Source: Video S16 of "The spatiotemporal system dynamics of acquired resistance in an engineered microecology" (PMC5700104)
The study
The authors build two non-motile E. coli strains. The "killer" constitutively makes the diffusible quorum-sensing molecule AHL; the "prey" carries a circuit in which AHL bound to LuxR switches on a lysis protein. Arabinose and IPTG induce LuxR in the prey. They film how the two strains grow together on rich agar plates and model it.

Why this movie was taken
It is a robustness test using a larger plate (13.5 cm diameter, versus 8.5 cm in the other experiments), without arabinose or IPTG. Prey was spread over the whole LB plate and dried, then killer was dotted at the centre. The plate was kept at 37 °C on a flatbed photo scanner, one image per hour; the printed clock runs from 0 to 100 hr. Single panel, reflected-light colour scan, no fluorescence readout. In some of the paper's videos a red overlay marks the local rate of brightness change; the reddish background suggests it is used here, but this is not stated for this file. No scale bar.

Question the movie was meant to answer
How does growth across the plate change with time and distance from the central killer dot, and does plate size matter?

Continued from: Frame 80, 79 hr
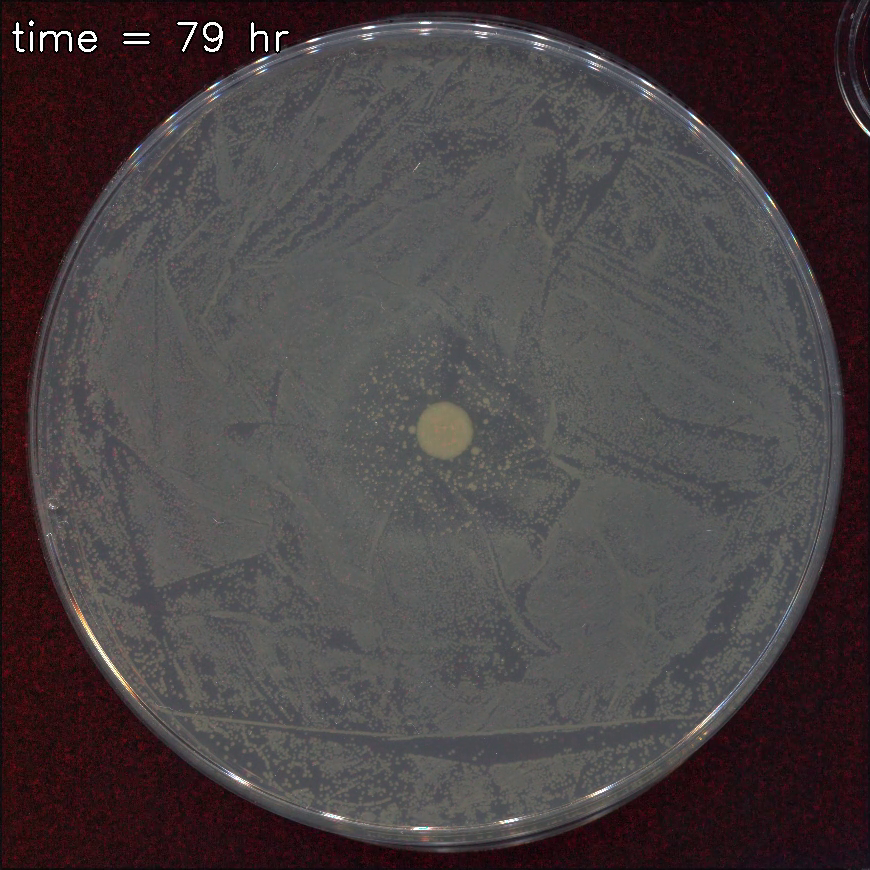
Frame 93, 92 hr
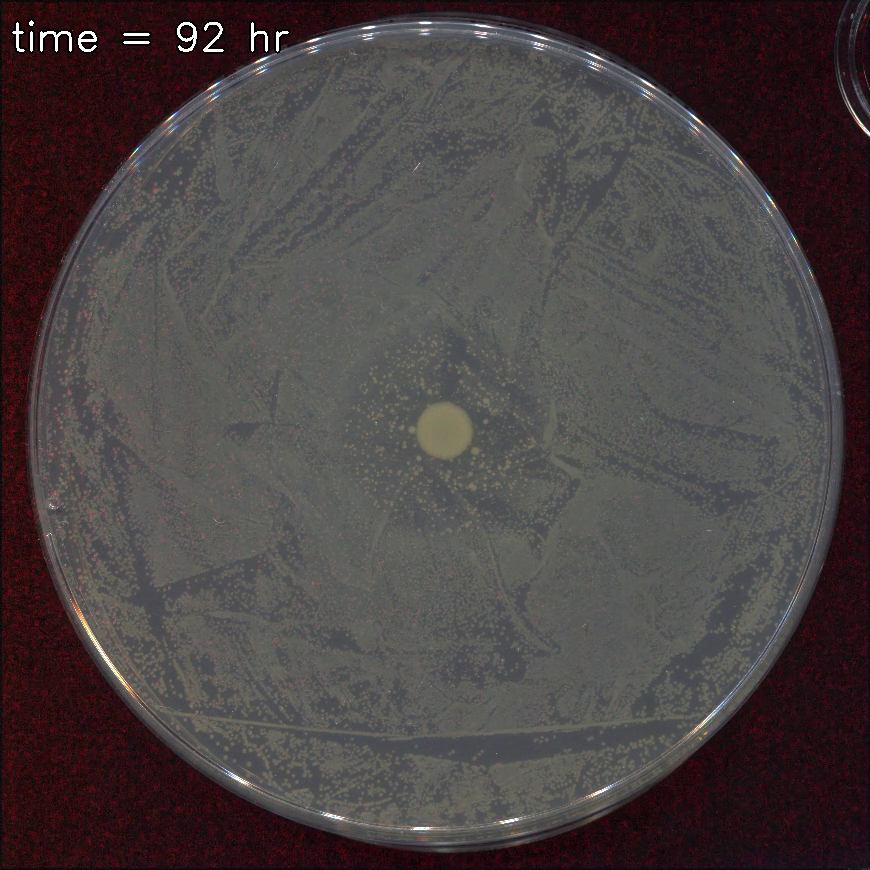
Most prey and the killer remain in stationary phase, but prey on one side of the plate becomes studded with small new bright spots. The killer's slow brightening ends by about 81-83 hr; its interior then holds level, without the colony widening or visibly thinning, so ageing or drying is at least as likely as growth.

The prey spots were indistinguishable from noise at 79 hr. By 85 hr brightening spots clearly outnumber darkening ones, and by 92 hr there are several hundred, most of them on the side where the lawn dimmed first. Their number grows steadily and they stay in place, so they are unlikely to be noise. Subpopulations of mutants can keep growing on ageing bacterial colonies by using acetate left there [PMC4183559], so these could be small pockets of such regrowth, perhaps fed by material from prey that deteriorated earlier. Uneven drying that sharpens the lawn's texture remains possible.

The killer's zone keeps its outline, colonies and open agar, while the outer lawn brightens slightly overall. Any AHL still present is therefore not causing visible late lysis.

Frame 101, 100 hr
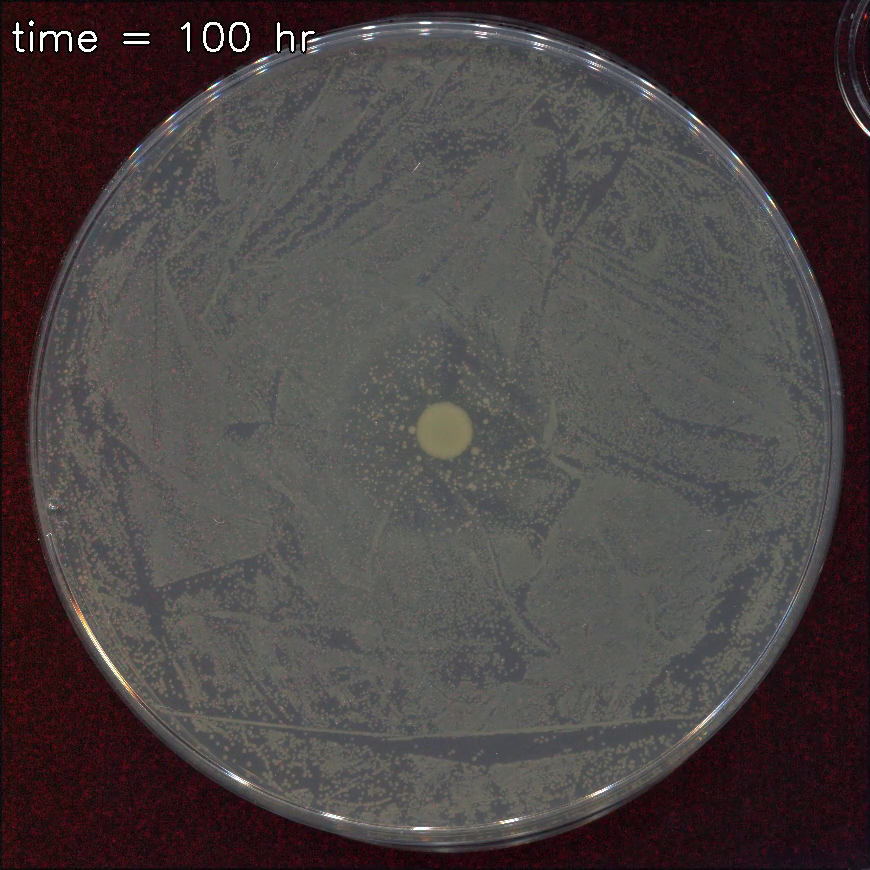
Most of both populations ends in stationary phase, while the scatter of small bright spots in the prey keeps increasing over these eight hours. The spots grow in number by about half, mainly on the same side of the plate, and begin to show more on the other sides too. This keeps localised regrowth, perhaps by mutants, a reasonable explanation, although slow drying could still contribute and only sampling the spots would tell. There is no visible late lysis. The killer colony keeps its width of about 9.3 mm, the small colonies around it neither enlarge nor merge, and the gaps in the lawn stay open.

The killer's zone is still outlined by its darker, colony-studded ground, whose border had settled about 1.3 cm beyond the killer's edge by roughly 25 hr. The killer's reach was therefore set while prey was growing and never approached the rim, probably because stationary prey with leaky LuxR responds little to AHL. A larger dish should mainly add prey beyond that reach, though this movie has no small plate for comparison. Without a killer-free or AHL-free control on this plate, lysis, growth arrest and early nutrient competition remain unresolved as causes of the zone.

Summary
Killer cells release AHL, which can switch on lysis in prey through LuxR, here only at a leaky level without inducers. Both non-motile strains also share nutrients. The killer became visible by about 7 hr and the prey by 9-11 hr; dense prey patches appeared first and sparse ones caught up by about 14 hr. Prey near the killer began to lag at 13-14 hr and had stalled beside it by 19-20 hr. The stalled zone's border reached about 1.3 cm beyond the killer's edge by 25 hr, then barely moved. Prey inside it levelled off at about half the lawn's brightness gain without dimming, so arrest is better supported than mass lysis. The outer lawn slowed from 22 to 31 hr, apparently on its own food supply, with cells beside open agar lasting longest. It then dimmed: a ring around the zone at 31-34 hr, one side from about 35 hr and the rest by 48 hr, losing roughly a sixth to a fifth of its gain. Over the same period colonies spread outward through the zone, surging at 42-45 hr and quieting by 60 hr. Small bright spots appeared in the lawn after about 80 hr. The killer colony widened by about a fifth, from 7.65 to 9.3 mm, mostly between 15 and 53 hr. The overlay marks brightening and dimming alike, so direction was taken from the brightness itself.

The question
Growth depends on distance only near the killer. Prey there lags from 13-14 hr and stalls by about 20 hr, while prey farther out fills in and then slows according to local density, with no centred front reaching the rim (15 and 25 hr frames). The 40 hr frame shows lopsided dimming of the lawn while colonies gain close to the killer; the 100 hr frame shows the zone still outlined but partly recolonised. The movie answers the time and distance part fairly clearly. It answers plate size only partly: the zone lies far from the rim, so the wall probably matters little, but no small plate is shown. Another plate of the study, apparently a smaller one (Video S15), gives a similar zone, roughly 1.5 cm beyond the killer, though its inducer state is not known here. This movie does not prove AHL caused its zone. In Video S2, AHL alone keeps prey off the centre of a plate without any killer, but with inducers present.

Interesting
1. Zone colonies arise first nearest the killer, where AHL should be highest, and appear progressively outward until about 50 hr. They could be prey that escaped the circuit and grew on unused food, or survivors that recovered; induced prey without a killer also produces discrete colonies on a stalled lawn (Video S3). Moderately sure they are prey; unsure which kind. Pick them, re-expose them to AHL and sequence LuxR and the lysis gene.

2. A collar of prey just outside the zone keeps growing longer than the lawn behind it at 25-31 hr, then dims with its surroundings by 34 hr. Food left in the zone may feed it, implying prey there stopped before starving. Moderately sure. Repeat with an AHL-null killer and with prey lacking the lysis gene, and stain for dead cells.

3. The lawn dims as the zone's colonies surge, and it does so lopsidedly. Confident that brightness falls; low confidence in why. Partial lysis, shrinking of starved cells or a texture change could do it. The killer is probably not required, because prey spread alone also dims, later, from a patch that spreads (Video S5). Stain for dead cells and count viable ones across the dimming side, and rotate the plate.

